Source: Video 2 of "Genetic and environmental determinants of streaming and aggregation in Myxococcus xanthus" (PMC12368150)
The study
The authors spot starving M. xanthus, a rod-shaped gliding soil bacterium, on agar, film it, and measure cell speed, alignment, local density and persistence in wild type and two motility mutants.

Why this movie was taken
It shows wild-type strain DK1622 on TPM starvation medium, probably at high density (1.25 x 10^10 cells/mL; low is 2.0 x 10^9). About 1 cell in 20 carries tdTomato (white); the others are unlabelled and dark, so brightness reflects how many labelled cells are present locally. Suspensions often contained small clumps that were not removed before spotting. Single panel, a 400 by 400 pixel crop; one frame per min, clock 0 to 410 min, starting about 5 min after cells reached the agar. "Pre-stream" is the authors' printed name for the initial phase. Scale bar 50 µm.

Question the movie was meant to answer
How do the movement, alignment and local density of starving wild-type cells change over time, and where?

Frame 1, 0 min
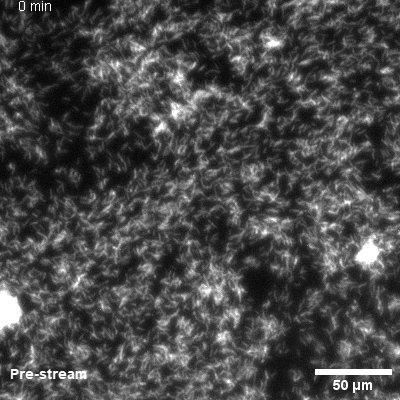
Starving *Myxococcus xanthus* cells have just been set down on agar as a crowded, largely disordered layer. Each cell is a flexible rod several micrometres long that moves along its long axis by two engines: type IV pili that extend, grip exopolysaccharide or neighbouring cells and retract (S-motility), and Agl-Glt complexes that push against the surface (A-motility). Cells periodically swap front and rear, partly under Frz control. In earlier work, starvation raises (p)ppGpp and starts intercellular signalling, and the cells then stream, aggregate and build fruiting bodies where some become spores. The movie asks when and where speed, alignment and density change along that path.

The tdTomato cells appear as short wisps pointing in many directions, with only small patches sharing an orientation, so no streams connect them yet. Local density is already uneven: labelled cells are crowded in some patches and sparse in others, probably from the way the drop settled, although a dark gap could still hold unlabelled cells. Two compact, saturated masses, one at the field edge, are probably clumps carried over from the suspension, since about 5 minutes is too short for developmental aggregation. They could later recruit cells or disperse. One frame cannot show whether cells are moving.

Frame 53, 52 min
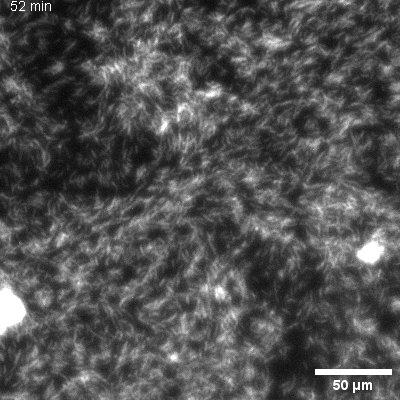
The cells have barely moved for most of this interval: the layer settles for about 10 minutes and then nearly freezes. The pattern of labelled cells shifts noticeably at first, but between about 20 and 50 minutes it hardly changes over 10 minutes at a time. In earlier work starving *Myxococcus* cells likewise show low motility at first, then a burst of movement and streaming (PMC10654071); here they may be short of traction on newly settled agar, still adjusting to starvation, or reversing so often that they go nowhere.

The small domains that seem to appear within 9 minutes cannot be read as alignment, because focus softens from about 3 minutes and stays soft through 52, which merges neighbouring wisps into longer strokes. Some oblique strands inward from the edge clump do persist, so a little local order was probably laid down as the drop settled. The large rich and sparse regions remain, and both clumps persist without clear growth, so neither is yet visibly drawing in cells.

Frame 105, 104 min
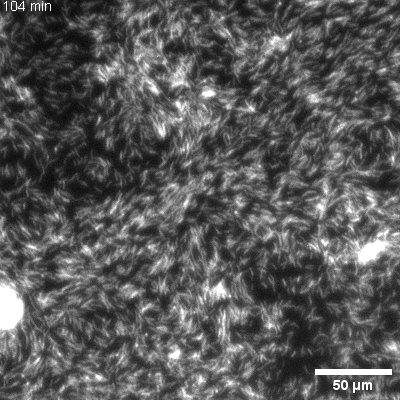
The layer is still in its pre-stream phase, but its cells are starting to move, and neighbours line up more consistently as they do. The pattern of labelled cells held for more than 30 minutes at the start of this interval; by 104 minutes it is half lost in about 17. By about 87 minutes, parallel labelled cells form a clearer oblique band through the middle of the field, and a similar domain strengthens toward the upper right, while curved and mismatched patches remain between them. Focus sharpens abruptly near 61 minutes, but the domains keep changing afterward. Repeated contacts probably align cells as motility rises, and reversals could let this happen without long travel; individual tracks are needed to confirm that.

Cells have slightly evened out the density: the sparse upper-left and lower-right areas hold more scattered labelled cells, and the rich patch beside the former is a little looser. The small clump has stretched into a spindle along the direction of adjoining cells, mostly after 70 minutes, so its cells are probably loosening or sliding along one another, although local joining is possible. The edge clump shows no clear growth, so aggregation is not yet evident.

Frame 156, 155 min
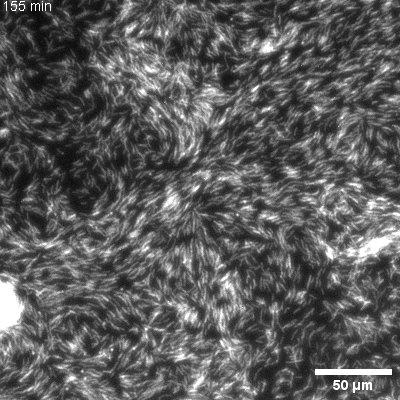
The cells have extended their local alignment into domains tens of micrometres long but have not concentrated into dense streams. They also move more: the pattern of labelled cells is now half lost in about 9 minutes, against 17 at 104. The oblique band through the centre runs more continuously toward the upper right, and cells below and beside it fan out from a point near the centre that was already visible around 112 minutes. Sharper detail at 155 minutes exaggerates the order somewhat. Such a fan is an orientation defect, where packed rods cannot match all their neighbours; in other *Myxococcus* layers, cells flow on average into comet-shaped defects and start new layers (PMC11754464), but no clear accumulation marks this one yet.

The small clump stays compact until about 138 minutes, then frays and draws out along adjoining cells by 155. This favours its cells sliding apart over local joining. Labelled cells also spread into the sparse lower-right region, so motility is probably redistributing cells. The upper-left region stays sparse and the edge clump shows no clear growth: the layer is ordering before it aggregates.

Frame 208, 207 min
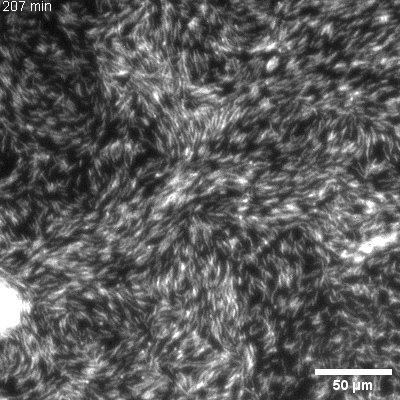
The cells are still refining their alignment within domains rather than gathering into streams. Below the central fan, patches rich in labelled cells at 155 minutes break up by about 190, leaving a broader, more even sheet of cells pointing away from the defect. Cells probably spread by gliding back and forth along their neighbours, since reversals allow mixing without net flow.

The defect itself stays near the same place for most of the interval, although individual cells around it change. By 207 minutes its sharp apex looks blunter, with cells arching over it, but slightly softer focus may contribute. A labelled-rich patch persists beside the apex while a dark notch comes and goes, so the defect is not clearly drawing cells in.

The right-hand clump narrows and frays further, supporting dispersal, with fine strands of cells joining its surroundings around 198 minutes. The edge clump changes little and the upper-left region stays sparse: local order is still outpacing aggregation.

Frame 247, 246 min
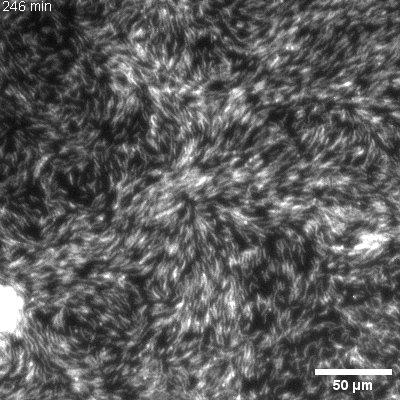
The cells are exchanging places ever faster along diffuse aligned bands, and the layer's orientation defects outlast the cells that form them. The pattern of labelled cells is now half lost in about 4 to 5 minutes, against 6 at 207, and labelled cells shift mainly along their own long axis, so streams are probably building although no dense one stands out. At the central defect, the blunt arch seen at 207 minutes gives way by about 226 to 233 minutes to a tighter fan, and by 246 cells splay below and to both sides of a dark core. The earlier blunting was therefore temporary. Labelled cells do not pile up at that core, although unlabelled cells could occupy it. Crowded neighbours probably hold the mismatch in place while cells glide and reverse through it.

The right-hand clump goes from a nearly solid spindle to separate streaks lying along adjoining cells, further evidence that its cells are sliding apart. Below it, cells keep bending into small, shifting patches, so alignment there stays short-ranged.

The edge clump shows no sustained growth, while parallel cells skirt its lower side. With the upper left still sparse, these cells show no sustained gathering into an aggregate.

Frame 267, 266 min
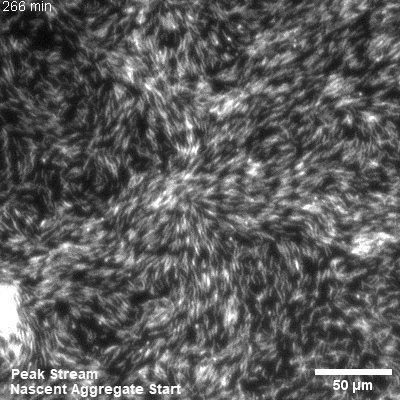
The cells have entered the window the authors mark as peak streaming, labelled from 260 minutes, with a nascent aggregate marked as starting at 265, although the visible shift is gradual. Streams here are aligned, still diffuse bands rather than dense ropes, and local alignment is about as high as it has been.

Parallel cells run from the lower left through the centre to the upper right, and another strand descends from above to meet them. The central fan briefly becomes an arch around 253 to 256 minutes, then tightens again. Beside its lower flank, cells extend their alignment into the patchy region, partly filling its dark gaps. Labelled cells also occupy the formerly dark core and become slightly denser on the band just left of it, but no compact mass forms there.

Beneath the edge clump, labelled cells become more crowded over the last 10 minutes or so. They may be joining it as an aggregate seed, but its cropped view leaves growth uncertain. The upper left stays sparse.

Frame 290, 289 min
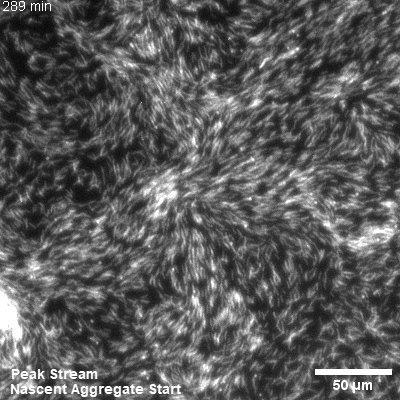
The cells are now gathering, modestly, where aligned bands meet at the central defect. Beside the fan's apex, labelled cells pack into a brighter patch, most clearly from about 281 minutes, while their neighbours still splay below. This is the best candidate so far for a nascent aggregate, but it is loose and could disperse like earlier patches. In other *Myxococcus* layers, cells flow into comet-shaped defects and pile up (PMC11754464); similar inflow may act here. Slowing is better supported: from about 280 minutes the pattern of labelled cells at the centre lasts longer than it does elsewhere, where it was equally short-lived near 265. A local excess of labelled cells could still mimic the accumulation.

Cells keep the lower-left, upper-right and descending bands joined at this centre, while the upper left stays sparse, so streaming and accumulation overlap. Toward the lower right, alignment remains short-ranged as gaps open and refill within minutes.

The edge clump's visible part narrows rather than grows, so it gives no support to my suggestion that it seeds an aggregate, though the crop limits this. The right-hand clump persists as frayed streaks and, by 289 minutes, meets an oblique strand of cells from the centre.

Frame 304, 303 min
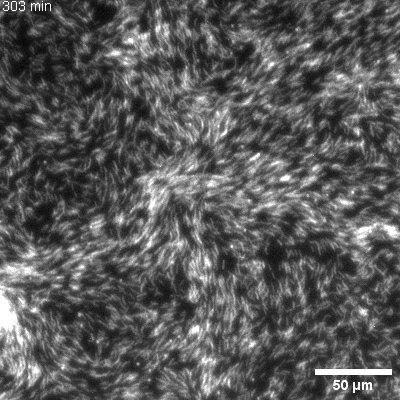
The cells are loosening the small accumulation at the central defect, so aggregation there is still reversible. Labelled cells stay packed beside the fan's apex until about 296 minutes, form a ring around a darker core at 298, then spread by 303 into strands that bend over the apex. My candidate nascent aggregate has therefore not been sustained here, although unlabelled cells may remain in the core. Probably cells left by gliding and reversing along the joined bands faster than others arrived; in other work, small aggregates disperse mainly because cells approaching them reverse sooner, which can outweigh slowing inside (PMC10654071). Across the layer the pattern of labelled cells is now half lost in under 3 minutes, its fastest turnover so far.

The bands outlast the patch. Below the defect, cells draw into a clearer descending strand by about 294 to 296 minutes, and dark gaps widen on its right flank, consistent with cells shifting between lanes. The lower-left band becomes richer in labelled cells just above the edge clump, but the clump's visible part does not grow. The right-hand clump thins into a short arched strand, continuing its dispersal.

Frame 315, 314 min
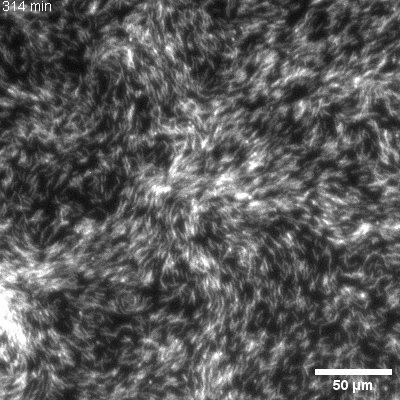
The cells are regathering at the central defect, so the dispersal seen at 303 minutes was not final. From about 308 to 310 minutes, labelled cells pack into small bright groups at the fan's apex and along the band just to its right, up to about 40 µm from the earlier patch, and these groups shift but remain at 314. Probably the joined bands keep bringing cells back to a crossing they can also leave, though this is a loose cluster and could again reflect chance grouping of labelled cells.

Right of the descending strand, cells fill the dark gaps within about 5 to 7 minutes and take up orientations that curve from the upper band into the strand. That strand becomes broader and less distinct, consistent with cells spreading sideways out of the lane.

Beside the edge clump, labelled cells form a richer, fan-like fringe, with streaks trailing from its lower side. Recruitment or shedding could produce this; the crop hides which. The right-hand clump is reduced to short oblique streaks. The upper left, sparse until now, begins to fill with scattered labelled cells, as expected if fast-moving cells are spreading out of crowded bands.

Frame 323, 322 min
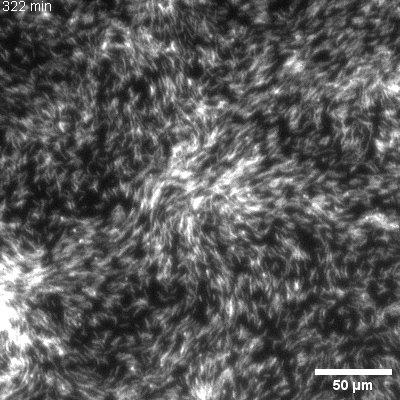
The cells are holding the new gathering at the central defect and broadening it, even though the small groups inside it keep changing. The group at the apex loosens by 317 minutes. Another compact group forms just to its right at about 318 to 319, then is replaced by oblique streaks by 321. By 322 minutes, labelled cells form a denser fan, arching over its left flank and splaying below and to the right, while the area above its right side becomes darker. This turnover suggests that cells still glide through the crowd, with arrivals probably matching or exceeding departures. It supports a nascent aggregate better than chance grouping does, but eight minutes cannot show that it will last.

The edge clump's visible saturated part extends along its upper and lower sides, with cells radiating into the fringe, as the band toward the centre thins. Recruitment now looks more likely than shedding, so the clump may be seeding an aggregate after all, though the crop hides the rest of it.

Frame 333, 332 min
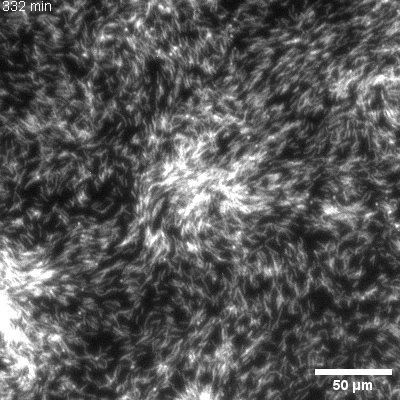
The cells are turning the central gathering from an open fan into a rounder, more crowded patch, which has now lasted over 20 minutes and strengthens the case for a nascent aggregate. By about 324 to 325 minutes, labelled cells fill in around the apex, and they stay packed there through 332, with cells curving around the left flank and splaying to the right. Small groups and a dark pocket on its upper side still change within minutes, so its cells have not locked in place, but the pattern inside lasts longer than outside, consistent with slowing or less persistent movement in the crowd. The descending strand fades and its surroundings hold fewer labelled cells, consistent with net inflow.

At the right end of the upper band, cells bend into a bright arch from about 329 minutes, with others hanging below it in curved rows: a new orientation mismatch, not yet an aggregate. A small cluster at the lower edge keeps cells radiating around it. The edge clump grows at the same time: its saturated part enlarges by about a quarter and its fringe becomes more crowded. This supports recruitment there too, although the crop hides the rest. The upper left keeps filling, so cells are not draining toward the centre from everywhere.

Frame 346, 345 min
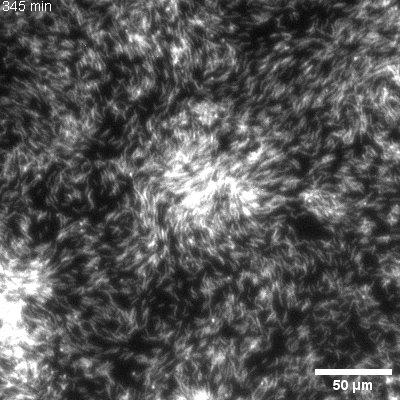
The cells are consolidating the central gathering, now sustained for over 30 minutes, so I now read it as a true nascent aggregate. Labelled cells stay crowded at the old defect throughout, and by 341 to 345 minutes they form a broader, brighter core, about two and a half times as bright as the typical layer. Its bright groups still rearrange, so cells remain mobile inside; probably they slow or move less persistently there and arrivals exceed departures. Cell stacking could also add to the brightness.

Alignment declines across the layer as the aggregate fills, so the stream pattern is dissolving. Dark gaps open just beyond the aggregate's upper-left flank by 338 minutes and to its lower right by about 341, as expected if it drains its surroundings, though unlabelled cells may remain there. Farther out, the long-sparse upper-left region has filled almost to the typical density, so cells are also spreading away from the bands. Just to the aggregate's right, a loose streak rounds into a separate small patch, but its fate is open.

The edge clump's saturated part swells to a peak near 338 to 340 minutes while the band toward the centre dims, which favours recruitment, then shrinks slightly by 345; the crop still limits this. The right-hand arch persists, with cells below it drawn into a short strand, without forming a compact mass.

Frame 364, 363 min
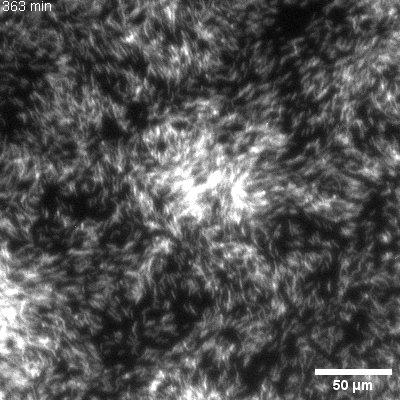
The cells are sustaining the central aggregate, now present for about 50 minutes, but its interior is still fluid. Labelled cells keep the core crowded throughout, with streaks splaying from its right side. By 363 minutes they form two bright groups around a dimmer cleft, though softer focus contributes to the blur. Over 5 minutes the pattern inside keeps about twice the likeness to itself that the surroundings keep, so cells probably slow or move less persistently in the crowd, and the aggregate holds its place while its members rearrange. Its lower flank thins from about 354 minutes, leaving a sharper boundary, and a small group gathers beyond it at the lower left from about 357, joined to a curved strand.

The small patch to the right loosens into streaks by 351 to 354 minutes and remains a diffuse band beside the core, so it has not become a second aggregate.

The edge clump loses most of its saturated area while the core keeps its position. Yet the labelled signal of that region as a whole falls only about a tenth, so its cells are mainly spreading out nearby rather than leaving. Recruitment there has stopped or reversed, although the crop hides the rest.

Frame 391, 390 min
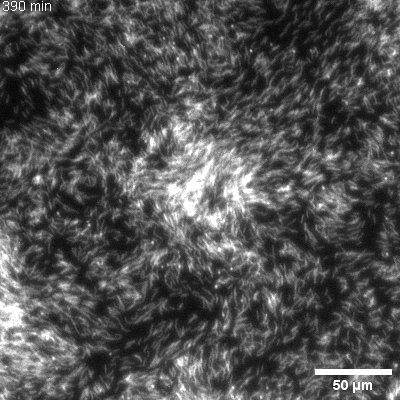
The cells keep the central aggregate in place, now for nearly 80 minutes, but reorganise its interior instead of visibly enlarging it. From about 368 to 372 minutes, the cleft between the two bright groups becomes a dim pocket bordered by crowded labelled cells; it changes shape but persists through 390, longer than earlier pockets. On its right side, cells keep splaying from nearly the same point, so the old orientation defect still organises the aggregate's edge. Sideways packing around a mismatch could sustain this pattern, or cells may be circling a core; without tracks I cannot tell. The pocket may also hold unlabelled or out-of-plane cells, so it need not be empty.

Outside, the lower-left group loosens into strands by 376 minutes, while labelled cells scatter into the gap left of the core. Drainage is therefore not one-way, and arrivals probably now roughly balance departures. The edge clump persists as a patchy fringe without sustained growth.

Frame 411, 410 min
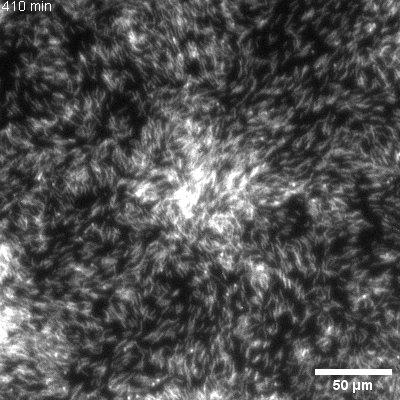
The cells finish the movie with the central aggregate, now nearly 100 minutes old, still fluid and loosely bounded. The dim pocket persists until about 403 minutes, then labelled cells largely fill it by 407 to 410, so it was a temporary arrangement, not a stable core, and my suggestion that cells circle it loses support. The left group stays crowded, while the pointed splay on the right softens into oblique, more parallel streaks: the old defect no longer organises that edge so clearly.

From about 400 minutes, cells also gather in small shifting groups below the core and toward the lower right, and others thicken its left flank. Arrivals, departures or spreading from within could each explain this. The edge clump remains a patchy fringe.

Overall, nearly still cells became motile, aligned locally, then accumulated, and the one clear accumulation fully in view lasted where bands met. Alignment outside it has since fallen back toward its early level, so the streams did not outlast aggregation. The labelled pattern inside still turns over more slowly than outside, which supports slowing or reduced persistence in the crowd, although stacking could contribute and tracks are needed to show it. No compact fruiting body appears by 410 minutes.

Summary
Starving *M. xanthus* cells glide along their long axes, using pili and surface-adhesion motors, and periodically reverse. In a crowded layer, collisions between these rods, and probably shared slime trails, turn individual movement into collective order. Here, cells began disordered and, after about 10 minutes of settling, lay nearly still until about 50 to 60 min. Motility then rose steadily and alignment followed from about 75 min. By 155 to 207 min domains spanned tens of micrometres and met at a fan-shaped orientation defect near the centre. Aligned but diffuse bands persisted through the authors' marked peak of streaming, from 260 min. Cells gathered at the defect from about 281 min, loosened by 303, and regathered from about 308. That gathering became rounder by 332, reached about two and a half times the typical brightness by 345 and stayed to 410 min, while its interior kept rearranging and alignment elsewhere declined. The right-hand clump dispersed; the edge clump swelled near 338 min, then spread into a patchy fringe. No compact fruiting body formed.

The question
The movie answers much of it. Movement changed first: the pattern of labelled cells held for more than 30 min early on, was half lost in about 17 min at 104, 6 at 207 and 2.5 around 312, then slowed slightly to 3. This is turnover, not speed; without tracks I cannot give speed, reversal rate or persistence. From about 280 min turnover was slower at the centre than around it, which supports retention there but does not exclude inflow. Alignment rose next, was highest from about 207 to 290 min, stayed short-ranged toward the lower right, and fell back after about 320. The early impression of alignment before 60 min comes from soft focus. Local density first evened out, then rose lastingly at the centre where bands met, while the long-sparse upper left filled between about 300 and 345 min. With about 1 cell in 20 labelled, brightness gives only approximate density, and cell stacking could add to it.

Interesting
1. The aggregate formed within roughly 15 µm of a defect visible since about 112 min. Defects may set where cells gather, as in other *Myxococcus* layers (PMC11754464). Moderately sure of the overlap, unsure of cause: this is one site. Test by mapping defects across many fields and asking whether they predict aggregates better than early density does.

2. Neither carried-over clump became a lasting compact aggregate. The right-hand one drew out along its neighbours, so inherited density alone may not suffice. Fairly sure for that clump, less for the cropped edge one. Test by adding differently labelled clumps to filtered suspensions and tracking their cells.

3. The first central gathering failed and a later, larger one, centred about 25 µm away, lasted. Slower turnover at the centre was already present before the first one loosened, so slowing alone did not hold it; size, or a change in when cells reverse, as in dispersing aggregates elsewhere (PMC10654071), could decide. Low confidence, since chance grouping of labelled cells could contribute. Test by labelling all cells for density, tracking a sparse second label, and comparing the survival of early and late clusters of matched size.

